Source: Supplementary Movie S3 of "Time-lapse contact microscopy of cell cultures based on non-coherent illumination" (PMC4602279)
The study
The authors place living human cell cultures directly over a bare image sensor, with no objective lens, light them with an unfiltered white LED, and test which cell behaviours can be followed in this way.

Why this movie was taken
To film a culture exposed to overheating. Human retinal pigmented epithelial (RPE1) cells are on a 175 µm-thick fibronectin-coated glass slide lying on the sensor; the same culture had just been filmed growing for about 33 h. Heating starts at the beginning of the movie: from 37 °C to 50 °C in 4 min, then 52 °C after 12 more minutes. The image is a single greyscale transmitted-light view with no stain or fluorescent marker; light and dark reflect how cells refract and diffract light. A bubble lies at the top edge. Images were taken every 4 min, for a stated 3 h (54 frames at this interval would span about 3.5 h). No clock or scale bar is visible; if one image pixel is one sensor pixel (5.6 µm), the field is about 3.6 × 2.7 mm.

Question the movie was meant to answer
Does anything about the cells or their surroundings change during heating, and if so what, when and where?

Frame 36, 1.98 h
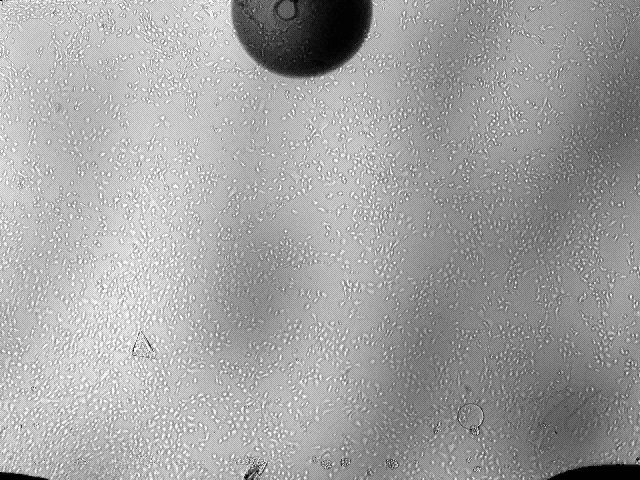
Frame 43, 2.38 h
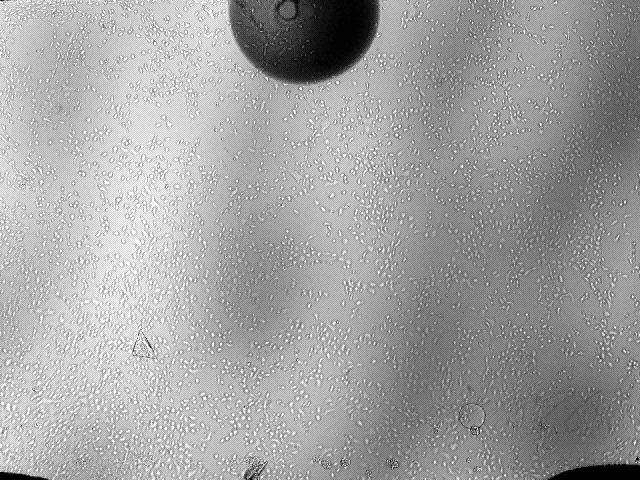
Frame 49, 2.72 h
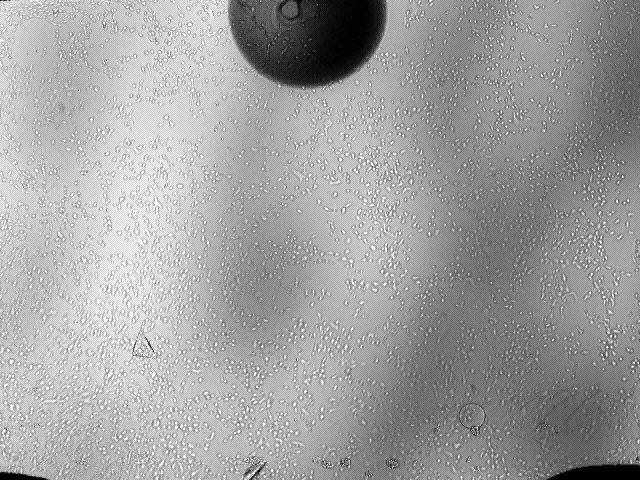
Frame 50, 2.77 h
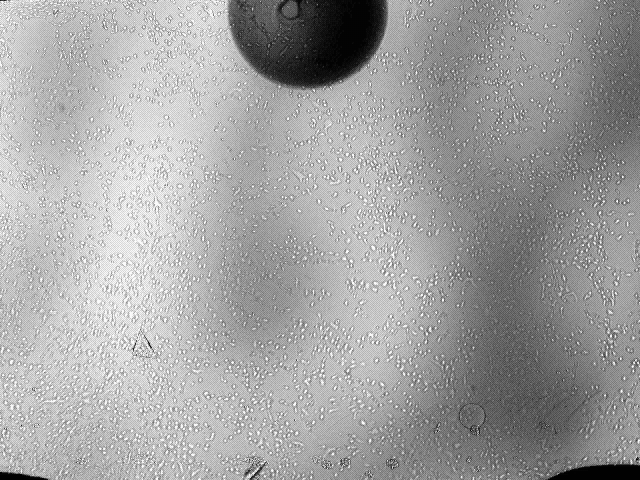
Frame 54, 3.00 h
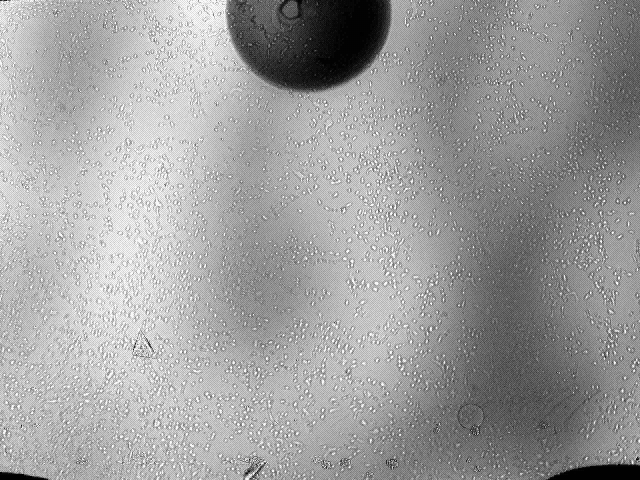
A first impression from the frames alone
Delayed second change: rounded cells lose their bright centres and become dark-rimmed in a regional order. Frames: from about 2.0 h cells on the early-rounding side turn into small, faint, dark-rimmed bodies, while far-side cells still focus light well. The background there is bright, so simple dimming does not explain it. Inference: loss of soluble protein through leaking membranes would separate shape collapse from membrane failure by more than an hour, giving two label-free stages of heat injury. Shrinkage, detachment, slide lift or tilt, or a changed angular spread of light through condensation could give the same appearance, and the slide is known to slip.

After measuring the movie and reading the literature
Heated rounded cells dim later, left side first
In one heated culture, rounded cells kept their bright centres for about an hour and then many of them, most on the left of the field, became fainter and narrower, but the movie cannot show whether they leak, shrink further or come off the glass.

No test of membranes, adhesion or height can be made from this movie, and no second heated culture exists. What follows concerns one culture.

Cells heated to 52 °C contract and round, so each acts as a small lens with a bright centre. The first reader saw that brightness fail later, beginning on one side. That is largely right. On the left, centres hold a plateau to about frame 39 (about 2.1 h) and then fall by roughly half by frame 54. At least 30% of centre contrast is lost in 231 of 309 left cells, 192 of 360, 135 of 385, and 185 of 450 at far right (72 of 280 outside a late shadow). With good tracking and steady background the series is 105 of 150, 131 of 282, 54 of 172 and 13 of 102.

The description is too strong in three ways. Most cells keep a weak bright centre: 34% of left cells fall below 5%, and 1% become darker than background. The dark rim hardly changes. The right is not fully spared: its median re-detected peak also falls, 13.0 to 9.3%. Position explains only a little once background brightness is held constant (0.18), and the dense corner does not lead.

Lighting and the camera are real traps. Half the pixels clip at left, and a droplet brightened that region at frame 41. Clipping, however, predicts a left peak of 0.148 where 0.072 is seen; after the step, on steady background, 101 of 180 left cells still fade against 16 of 66 right. Blur would widen spots and erase rims; spots narrow instead. Locally broadened light acting together with shrinkage remains possible.

Biologically, leakage is untested. Fading time is unrelated to rounding time in 1,142 cells (rho -0.02), which neither proves nor excludes it. Further shrinkage is better supported: 186 of 215 left cells narrow, and those narrowing more fade more (rho 0.38). Narrowing is also common at right, so it does not explain the regional difference. The paper's optics place this slide near the point where a round cell turns from bright to dark as its shape or attachment changes.

The paper plots a second fall in cell area, and its 3 h panel shows fainter left cells, while its text says dying cells 'remain bright'. Early optical change before membrane failure is known in neurons. What is new is a modest measured detail whose cause this file cannot decide.

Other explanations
1. Loss of soluble content through leaking membranes (first reader). Untested; about 15%. For: it would weaken focusing; dye uptake hours after an early optical change is reported in neurons (PMC3269420). Against: weaker focusing should also weaken the dark rim, which barely changes. Fading time is unrelated to each cell's rounding time (rho -0.02, n=1,142; left -0.03, n=211); tile fading time shows only a weak tendency (rho 0.29, p 0.06). This lack of link does not by itself exclude leakage.

2. Condensation lighting as the main cause. About 15%. For: moving droplets on the lid are acknowledged; a step at frame 41; tile end/peak correlates with background (rho -0.52), and position explains little once background is held (0.18). Against: fading continues after the step on steady background, 101 of 180 left against 16 of 66 right; background held against x adds only -0.06. Locally broadened light combined with shrinkage is not excluded.

3. Camera saturation. Under 5% as main cause. Clipping frame 34 at the later background predicts a left peak of 0.148; observed 0.072. Clipped left centres (x 0-100) fall from 0.69 to 0.28 as contrast falls. But only 1 left cell was never clipped, so the cleanest test could not be made.

4. Blur from slide lift or tilt. Under 5% as sole cause. Blur giving the same peak widens the spot to about 1.6 px and nearly erases the rim (-0.002); observed 1.17 px and -0.016. The slide slips 11-17 px, partly in jumps.

5. Protein coagulation increasing scatter. About 5%, untested. Integrated contrast at x 0-100 falls from +0.36 (frame 21) to -0.23 (frame 54), but it stays positive at x 100-200 and was negative throughout at x 200-300.

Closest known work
Nearest: PMC4602279 (opened), the same movie. Same: late area loss plotted; bright or dark pattern explained by adhesion and shape; cites dark dying cells in other lines. Differs: says RPE1 cells remain bright; gives no timing or place for fading. Left as new: only the measured delayed centre fading, its left bias, and its lack of relation to rounding time, in one culture.

PMC3269420 (opened at passages): in neurons, holographic phase falls within 10-20 min of a lethal glutamate pulse and trypan blue enters hours later. Same: early optical change separated from membrane failure. Differs: glutamate; its optical change is the early stage.
PMC9325748 (opened at passages): live and dead yeast distinguished by refractive index in holograms. Differs: yeast, alcohol, no two-stage sequence.
PMC6427468 (opened, searched for death, dead, heat, toxic: no match): LED lens-free culture imaging.
PMC5137949 (search result only, not opened): volume loss in etoposide-treated cells by holography.
The lens-free study cited as reference 39 was not found and is known here only through the source paper.

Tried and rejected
- Percentile contrast on all pixels: shows the fall but mixes in clipped pixels; replaced by the dimmer half.
- First displacement run failed on a software argument.
- Never-clipped cells only: 1 left cell, so no test at left; elsewhere these cells gave end/plateau 0.74, 0.86 and 0.75 from x 150 rightwards, so some fading occurs at right too.
- Inert control: one smudge at upper left moves with the cells and spreads and fades somewhat by eye. It is ill-defined and may be cells; if inert, it would count against a cell-specific change.
- Relative movement as a detachment test: confounded by poorer tracking of faint cells.
- Link between each cell's rounding and fading times: none found. The rounding times are sampled every 4 min and noisy, and no positive control was run for this correlation.
- Ten searches: no paper found showing this sequence in heated mammalian cells.

